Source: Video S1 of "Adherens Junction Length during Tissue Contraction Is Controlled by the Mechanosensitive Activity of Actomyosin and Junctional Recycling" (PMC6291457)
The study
The authors film the amnioserosa, the tissue that fills the dorsal gap of the Drosophila embryo and contracts during dorsal closure, and study how the geometry of its adherens junctions is controlled during this process. They compare junction path length with the straight distance between the two vertices at the junction's ends.

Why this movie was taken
It compares two genotypes side by side. Left panel: wild-type embryo. Right panel: embryo expressing a dominant-negative form of the small GTPase Rab5 (Rab5DN) in the amnioserosa, used to impair endocytosis. Both express E-cadherin-GFP, shown in white, which marks the adherens junctions outlining the cells. Images are from a spinning-disk confocal microscope. The clock printed in each panel runs from 0 to 90 min over 61 frames, so about 1.5 min per frame if evenly spaced. Scale bar 10 µm. The panels show two different embryos.

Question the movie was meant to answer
How do cell outlines and the length and shape of cell-cell junctions change over time in each genotype, and do the two differ?

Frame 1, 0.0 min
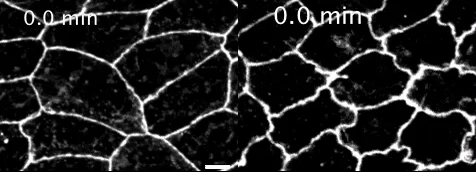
The amnioserosa is a single sheet of large, flat cells joined at their apical edges by adherens junctions, where E-cadherin binds between neighbours and connects through catenins to actomyosin. In dorsal closure, pulses of medial actomyosin shrink the cell apices, and the shrinking sheet helps draw the flanking epidermis together. A cell losing perimeter must also dispose of junction. Endocytosis can remove E-cadherin and membrane, and Rab5 directs incoming vesicles to and through early endosomes. Blocking Rab5 therefore asks whether junctions can still shorten in step with the distance between their vertices, or instead become too long and fold.

At time zero the wild-type cells are broad, and most of their thin junctions run straight or in smooth arcs, so path length barely exceeds vertex spacing; a few short ones are kinked. Faint E-cadherin puncta and patches lie within these cells, possibly including endocytic vesicles. The Rab5DN cells are generally smaller, and many of their junctions already bend and jog, with thick E-cadherin at several vertices and a blunt spur reaching into one cell. This fits surplus junction left by poor removal, but a single frame cannot exclude a difference in stage or tension between the two embryos.

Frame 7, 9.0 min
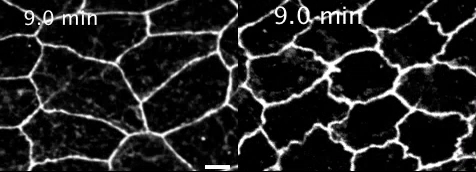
Both tissues remodel cell shape within minutes, but they handle junction length differently. In wild type, the largest cell loses the outward bulge along its upper border, and a neighbour's arched border flattens. The border between two adjoining cells goes from straight to S-shaped, straight again, then gently bowed. Pulses of medial actomyosin in opposing cells probably pull these borders back and forth; myosin is not labelled. The junctions mostly stay smooth, so little excess length accumulates, though 9 min is too short to show lasting shortening.

In Rab5DN, the central cell narrows as its neighbour widens toward it. Their shared, thick and ragged border becomes thinner and smoother, perhaps because stretching draws out stored slack, although a change in junction tilt could also thin it. Meanwhile a border in the row below crumples further. The blunt spur shortens but persists, consistent with slow junction removal. Thus the Rab5DN cells can still deform, and wiggliness is partly reversible, shifting between junctions rather than rising everywhere.

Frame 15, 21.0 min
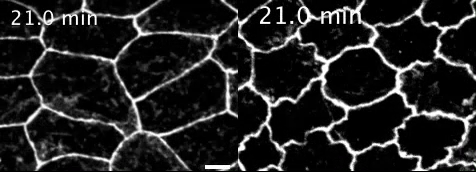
The Rab5DN cells are still pulsing, and their outlines fold and unfold as they do. The cell left of centre first rounds up with a smooth lower border. From about 15 min it draws in, and that border buckles into a zigzag while the upper borders become stepped. The lower-right cell also fills out and then crumples, while the central cell expands and its outline smooths into an arc. Junction length is apparently retained through contraction and taken up again on stretching, as expected if E-cadherin and membrane are removed too slowly.

The blunt spur shrinks to a bump and is gone by about 16 min, beside the short, thick junction between the left and central cells. That junction stays near 6 µm long throughout, so the spur did not open into extra visible length. It was perhaps a fold drawn sideways into the thick border, or a membrane tubule that retracted; E-cadherin-bearing tubular invaginations that can shed vesicles occur in the wild-type amnioserosa (PMC2763285).

In wild type, the largest cell's upper border shortens by about a tenth and straightens as its vertices draw closer. This only returns it to its length at 0 min, so stretch and recoil fit as well as removal. Its lower border still kinks near one end, so slack can appear locally.

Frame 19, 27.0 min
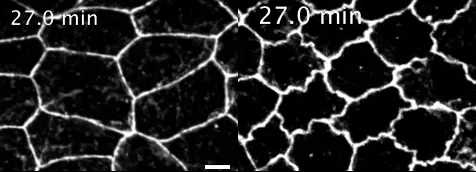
The Rab5DN cells keep redistributing slack as neighbours contract and expand out of step. The central cell, round at 21 min, draws in by nearly a fifth of its area within about 1.5 min, and its smooth lower arc becomes angular and jogged. The left cell also shrinks, and its border with the cell below stays stepped, sharpening again by 27 min. Its adjoining lower-left border instead pulls straight, so folding depends on local load as well as on how much junction is present. The bottom cell bulges up into its star-shaped neighbour. A hooked E-cadherin loop appears on the border beside the vertex right of the central cell, probably junction folding inward, although a membrane tubule or stalled compartment is possible.

In wild type, the kink at the end of the largest cell's lower border disappears by about 24 min, leaving it nearly straight. The short junction between the largest cell and the bottom cell meanwhile halves, from about 6 to 3 µm, without bending. Wild-type slack is thus transient here, either removed by endocytosis or simply pulled taut; E-cadherin-GFP alone cannot distinguish these.

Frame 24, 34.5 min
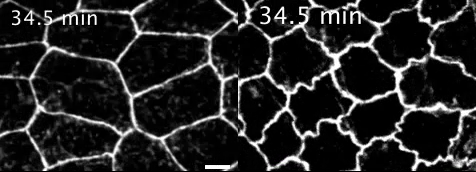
The Rab5DN cells keep trading slack as they pulse, but one folded border hardly changes. The left cell expands and its upper borders straighten, while the upper-right cell, fairly smooth until about 30 min, draws in and its outline becomes jagged. Yet the border between the left cell and its star-shaped neighbour keeps the same steps for all 7.5 min. These folds are therefore not simply erased when one adjoining cell expands; the star-shaped cell's pull, or stiff, E-cadherin-rich segments, may hold them. The hooked loop right of the central cell merges back into its border, which is left stepped, so folded junction now seems likelier than a stalled compartment.

In wild type, the largest cell's upper border shortens slightly without folding, and the bowed border between its two right-hand neighbours straightens. Below, the short junction between the largest cell and the bottom cell, squeezed to about 3 µm at 27 min, lengthens back to about 6 µm and stays straight. It shrinks and recovers instead of vanishing, in keeping with the lack of neighbour exchange reported for this tissue (PMC10775355). Reversal this quick suits elastic recoil or fast turnover better than one-way removal, and endocytosis itself is not seen.

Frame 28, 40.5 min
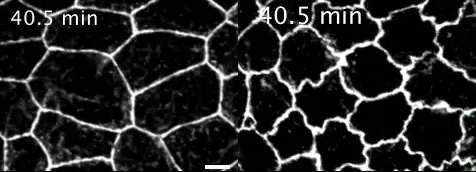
The Rab5DN cells now seem to be gathering slack at vertices as well as folding it along borders. On the border between the star-shaped cell and the bottom cell, the tall step becomes a shallower slope by about 39 min. The small hump beside its left vertex then collapses into a thick E-cadherin knot by 40.5 min, probably folded junction packed together; such knots could explain the thick vertices seen at the start. The border's traceable length falls by nearly a fifth as the knot forms, as expected if length is hidden there. The E-cadherin-rich vertex between the left and central cells also becomes bulkier, while the central cell's area stays within about a tenth of its starting value. The stepped border between the left and star-shaped cells still persists, so some folds outlast individual pulses.

In wild type, the vertex at the largest cell's upper right moves upward: the junction above it shortens while the one below lengthens, by about 3 µm each, and both stay straight. Wild-type junctions therefore adjust length both ways without visible storage, by turnover or elastic stretch and recoil.

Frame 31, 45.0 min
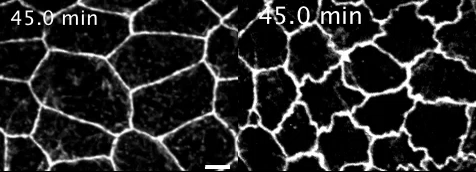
The Rab5DN cells again convert apparent compact stores of junction back into visible length. The E-cadherin knot beside the star-shaped cell's lower-left vertex reopens into a small hump within about 1.5 min and stays open, so it was probably packed, reversible folding rather than lasting accumulation. The clumped lower border of the cell right of the central cell stays lumpy at 43.5 min and becomes thinner and smoother only by 45 min. Meanwhile the central cell flattens and its lower-left arc sharpens into a corner. The steps between the left and star-shaped cells soften at one end but persist. A faint E-cadherin strand, visible on and off since about 31 min, again reaches into the star-shaped cell from its lower-right vertex. It may be a membrane tubule, like the E-cadherin-bearing invaginations described in the amnioserosa (PMC2763285), or medial E-cadherin.

In wild type, the largest cell's lower-left vertex moves upward: the junction above shortens while the one below lengthens, both nearly straight. Its lower and right borders also straighten, again with no visible folding, though pulling taut could contribute alongside removal.

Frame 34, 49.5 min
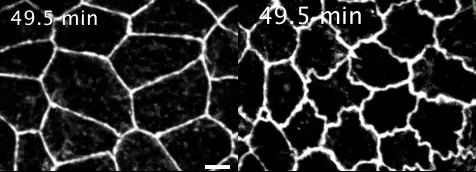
The Rab5DN cells keep folding and unfolding, and a very small cell apex narrows among them. It is a triangle where three larger cells on the far left meet, and by 49.5 min its opening has roughly halved, most of the loss coming within about 3 min, while its E-cadherin outline thickens. This may be a cell starting to delaminate, as about a tenth of amnioserosa cells normally do (PMC12402285), or just a deep constriction; it remains open.

The lower-right cell loses about a fifth of its area and its borders become jagged. The border above it, smoother at 45 min, clumps again, so that smoothing did not remove the excess. The cell below the central cell instead keeps its area. The steps between the left and star-shaped cells persist. The faint E-cadherin strand in the star-shaped cell is still present at 48 min and has only faded by 49.5 min.

In wild type, the largest cell narrows by roughly a tenth and its upper and lower borders shorten modestly, staying nearly straight. Contraction without folding fits matched junction removal, though elastic recoil could contribute.

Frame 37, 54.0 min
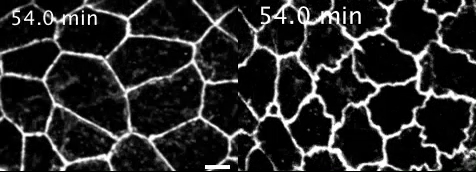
Much of the wild-type sheet is contracting. The largest cell and its upper-right neighbour each narrow by roughly another tenth and the cell below loses nearly a fifth of its area, while cells at both sides are drawn further into view; the lower-right neighbour holds its area. The upper borders shorten again and remain almost straight; the border between the two right-hand neighbours shortens with only slight waviness. Sustained shortening over 9 min without lasting folds favours junction removal over brief elastic recoil, although uptake itself is not visible.

The Rab5DN cells still redistribute slack. The central cell expands by about 15%. The short, thick junction at its right keeps its length of about 8 µm but lines up with the border below it into one straight run, and the clumped border above the lower-right cell thins again. The deep lobe in the steps between the left and star-shaped cells becomes shallower, but path and vertex distance shorten together, so most of that slack remains.

The tiny triangular apex stops closing: it reopens to about its size at 45 min, weakening the delamination reading.

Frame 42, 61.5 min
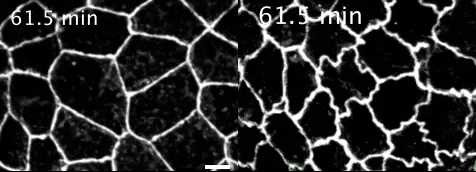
The wild-type largest cell pauses while its right-hand neighbours go on contracting. The upper-right neighbour narrows by nearly a fifth and loses almost a tenth of its area, and the lower-right neighbour loses a similar share, but the largest cell's area stays almost constant. As the vertex it shares with the upper-right neighbour shifts steadily toward that neighbour, its upper border lengthens by about 15% and stays smooth. Its lower border meanwhile shortens by about a tenth. The earlier shortening of the upper border was therefore partly reversible and is weaker evidence for lasting junction removal than it seemed; rapid turnover and elastic stretch both remain possible.

In Rab5DN, slack returns to borders that had opened. The steps between the left and star-shaped cells sharpen again, and the star-shaped cell's border with the central cell turns jagged. The lower-right cell's left border crumples tightly. A blunt E-cadherin knob appears atop the short, thick junction right of the central cell, probably newly packed folds.

The tiny triangular apex resumes closing and is almost a slit by 61.5 min, reviving delamination as a possibility, though its cell body is unseen.

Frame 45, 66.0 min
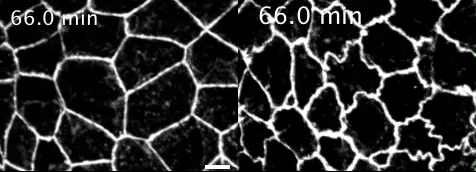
The Rab5DN cells continue to exchange folded and extended junction. As the bottom cell rounds out by about 15% in area, its right border bulges from nearly straight into an arc. The overhanging step on its border with the star-shaped cell opens into a gentler slope, over several minutes and without a jump, as expected if slack is pulled out. The cell to its left does the opposite at its base: the thick lower border shortens by about a tenth while staying E-cadherin-rich, and its thin end fills in. A tiny loop also opens in the border between these two cells, probably a fold that has packed sideways. The lower-right cell's left border stays tightly zigzagged. Below the bottom cell, a very small closed outline has come fully into view, with its own vertices and an area near 40 µm²; it is probably another strongly constricted apex.

The tiny triangular apex reopens from a slit into a clear triangle, its second reversal. A pulsing, constricted apex now seems likelier than steady delamination.

In wild type, the largest cell loses about an eighth of its area, and its upper and lower borders each shorten by roughly a tenth without folding. The upper border thus gives back the length it had gained by 61.5 min, so rapid turnover and elastic recoil both remain possible.

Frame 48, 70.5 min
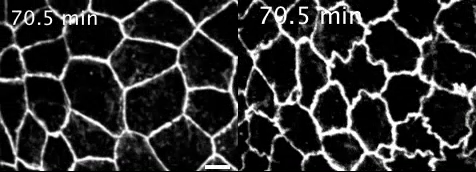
The wild-type sheet contracts as a whole again. The largest cell narrows by about a tenth and its neighbours to the right and below also lose area. Its upper border shortens by nearly a fifth and its lower border by about 5%, both without folding, while its left border keeps its length. Cells on both flanks are drawn toward it, bringing more outlines into view, so this is not only area traded with a neighbour. Because it extends the shortening seen up to 66 min, removal of junction gains some support, though elastic recoil still cannot be excluded.

In Rab5DN, the last exchange reverses. The cell left of the bottom cell fills out; its thick base lengthens by roughly a fifth and thins, and the tiny loop on its border with the bottom cell disappears by about 69 min. That loop was therefore probably a reversible fold. The bottom cell meanwhile loses about a fifth of its area, and the central cell becomes more angular. The steps on the star-shaped cell's upper left and the lower-right cell's zigzags persist.

The tiny triangular apex narrows again without closing, consistent with pulsing.

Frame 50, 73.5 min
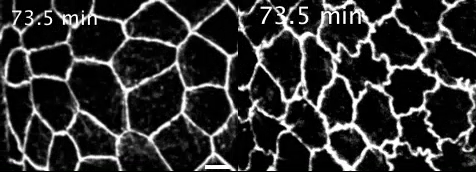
The Rab5DN cell below the central cell crumples within 3 min. Its rounded outline turns star-like, as its border with the star-shaped cell goes from smooth to wavy to sharply stepped and its border with the bottom cell gains a corner. Its area does not fall, and most of its vertices hardly change spacing, so vertices drawing together cannot be the whole cause: the border with the star-shaped cell gains about a tenth in path length. Medial actomyosin is probably pulling the borders inward at discrete points, using slack from the earlier bulge or from hidden folds. The cell left of the bottom cell reverses again: its thick base shortens slightly and turns lumpier with E-cadherin, consistent with repacking. A small knob at the star-shaped cell's upper-left vertex becomes a short spur, while the steps beside it persist.

In wild type, contraction continues, both flanks moving inward by about 2 µm. The largest cell narrows slightly and its lower border shortens by more than a tenth without folding. That border's continued smooth shortening since 61.5 min strengthens the case for junction removal, though endocytosis remains unseen.

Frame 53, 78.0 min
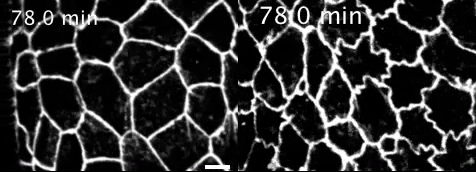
The Rab5DN star-shaped cell keeps its area while the cells below it shift toward it and slack is redistributed around their shared vertices. The two vertices at the ends of its border with the cell left of the bottom cell rise by roughly 3 and 5 µm, partly because tissue on that side moves with them. That border loses about a tenth of its length as it goes from arched to straight, while the border between the two lower cells lengthens by a similar amount. The neighbour's other side also pulls taut, so its apex turns from round to pointed at unchanged area. Next to the moving vertex, the star-shaped cell's border with the bottom cell is compressed into a lumpy, compact step, as if the shift packs junction there. The spur at its upper left persists. The very small apex below the bottom cell, down to about 25 µm² at 73.5 min, widens to about 40 µm², so it too pulses.

In wild type, both flanks keep moving inward, by about 2 to 3 µm. The cell above the largest cell narrows by nearly a fifth, and the border these two cells share shortens similarly without folding. The largest cell's lower border also shortens, by about 7%, and stays straight. Smooth loss on both sides of the cell continues to favour junction removal.

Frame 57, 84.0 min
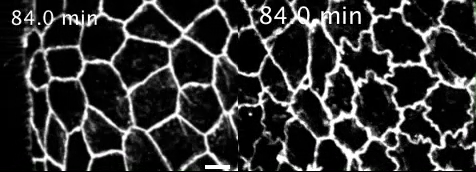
The Rab5DN cell left of the bottom cell contracts by about 8% of its area, folding one side while stretching another. From about 79.5 min its left border breaks into a sharp step with an inward E-cadherin spike, although its end vertices come only about 4% closer. Its right border turns wavy yet lengthens by about 15% as its end vertices move apart, while the border with the star-shaped cell shortens by about as much. As in the cell that crumpled at 73.5 min, medial actomyosin probably pulls in discrete points, and the spike could be junction packed at one of them. The left border had looked almost smooth, so smoothness did not mean its excess was gone. The earlier crumpled cell, below the central one, shrinks slightly but its top straightens, so folding and area are not tightly linked. The star-shaped cell loses about an eighth of its area. The tiny triangular apex stays open, supporting pulsing over delamination.

In wild type, the sheet keeps contracting, with the flanks moving inward by roughly 3 to 5 µm. The largest cell loses about 14% of its area and its upper border shortens slightly, but its lower border lengthens by about 7%, staying straight. The border between its two right-hand neighbours begins to bend. Length can therefore still be regained while the cell shrinks, so elastic stretch and turnover remain hard to separate from removal.

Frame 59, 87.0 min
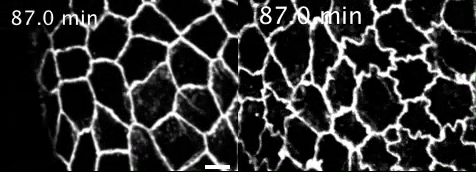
Both tissues contract, but the wild-type sheet now shows some lag between vertex approach and junction shortening. Its left flank moves in by about 3 to 5 µm, mostly after 85.5 min, and the cells between that flank and the largest cell narrow. The largest cell loses about a fifth of its area within 3 min. Its upper and lower borders each shorten by more than a tenth with little bending. The border between its two right-hand neighbours instead goes from slightly bent to distinctly jogged, with thick E-cadherin beside the vertex it shares with the largest cell. Fast contraction can probably outrun junction removal; one cell pulling harder could also bend the border. The fading flank outlines probably reflect tissue curving out of focus, not E-cadherin loss.

The Rab5DN cell below the central cell shrinks by nearly a tenth and its top jogs again, so its straighter top at 84 min was temporary. The cell left of the bottom cell keeps its stepped left border while its right border smooths, showing that slack is handled border by border. The small apex below the bottom cell stays open.

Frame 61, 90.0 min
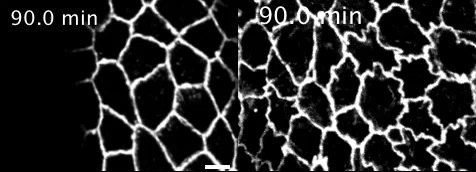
The wild-type sheet keeps drawing inward, and most of its junctions shorten with little folding. The largest cell loses a further 7% of its area, and its upper and lower borders shorten by about 1 µm each. Slack does not vanish everywhere: the border between its two right-hand neighbours stays jogged at 88.5 min and only partly straightens by 90 min, and the largest cell's upper border turns lumpy with E-cadherin. The outermost row fades from its outer edge inward, leaving junction stubs. The faint medial signal fades in several cells at once, so a change of focal plane or tissue curvature is likelier than E-cadherin loss.

The Rab5DN cells end still folded. The star-shaped cell's upper-left border notches more sharply, the cell below the central cell stays crumpled, and the bottom cell keeps a toothed right border despite its broad apex. The small apex below it stays open.

Over 90 min, eight wild-type borders lost about 47% of both path length and vertex distance, staying nearly straight. Fourteen Rab5DN borders also shortened, losing about 25% of path but 31% of vertex distance, so path fell behind and slack grew. Rab5DN therefore slows or limits junction loss rather than abolishing it. This supports Rab5-dependent junction removal, although with one embryo each and no visible uptake, it cannot prove it.

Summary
Amnioserosa cells are joined by E-cadherin junctions and shrink their apices during dorsal closure, probably through pulsed medial actomyosin (unlabelled here). As vertices approach, a cell must remove junction or fold it.

In wild type, borders adjusted smoothly during the first 45 min, and early kinks were brief. Contraction then dominated from about 45 min; the largest cell's area paused at 54–61.5 min while its upper border regained some length. By 90 min this cell had lost about 70% of its apical area, its upper border about two thirds of its length and its lower border more than half, both nearly straight. Slight bending appeared in a neighbouring border from 84 min and remained at 90 min. Loss on this scale is hard to explain by elastic recoil alone, so junction removal is likely.

In Rab5DN, junctions were already bent at 0 min. Cells pulsed, and slack opened and refolded repeatedly (15–27, 40.5–49.5 and 73.5–87 min). Several apices lost 40–60% of their area, so impaired endocytosis did not abolish contraction. Their borders shortened too, but less than the distance between vertices, and many ended deeply folded.

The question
The movie answers this clearly for shape and partly for cause. In eight wild-type borders, path length and vertex distance both fell by about 47%, and their ratio (vertex distance over path) stayed near 0.98. In fourteen Rab5DN borders, path fell by about 25% and vertex distance by 31%, and the ratio dropped from about 0.93 to 0.85. Steps and zigzags fluctuate (34.5, 54, 73.5 and 90 min), but the most folded borders become commoner late. Some Rab5DN borders, especially among the left-hand cells, remain fairly smooth, and some lose as much length as wild-type ones, so junction loss is reduced, not blocked.

The difference supports Rab5-dependent junction removal. Lower junction tension could contribute: elsewhere in this study a cut wild-type junction springs apart while a wiggly Rab5DN one barely opens, and in wild type recoil after cutting rises only above a ratio of about 0.93 (PMC10775355). However, this movie shows one embryo per genotype, the cells differ in size at 0 min, neither uptake nor tension is seen, and tightly packed folds are too fine to trace. Length ratios in several embryos are needed.

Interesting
1. Rab5DN vertices gather E-cadherin into knots and spurs. One knot formed at 40.5 min and reopened into a hump by 42 min, so it was probably a reversible store of folded junction. The early spur vanished by about 16 min without lengthening the junction beside it, so it may instead have been a membrane tubule, as described in normal amnioserosa (PMC2763285). Moderately sure for the knot only. Super-resolution imaging with membrane and endosome markers would test this.

2. Some Rab5DN borders crumple while their vertices hardly change spacing (73.5 and 84 min), and one gains visible path as it does so. Medial actomyosin may pull them inward at discrete points, using slack hidden in tilt or small folds. The geometry is fairly certain, the mechanism a guess. Filming myosin with E-cadherin in 3D, then laser-cutting medial actomyosin, would test it.

3. A tiny triangular Rab5DN apex narrows and reopens repeatedly (45–84 min), and another very small apex below the bottom cell, fully in view from about 64.5 min, fluctuates between about 25 and 40 µm² without closing. They may be strongly constricted cells that fail to delaminate, possibly because junction is not removed. Low confidence: cell bodies are unseen, and no wild-type delamination is available here for comparison. Depth imaging with membrane and nuclear markers, comparing delamination rates between genotypes, would test it.

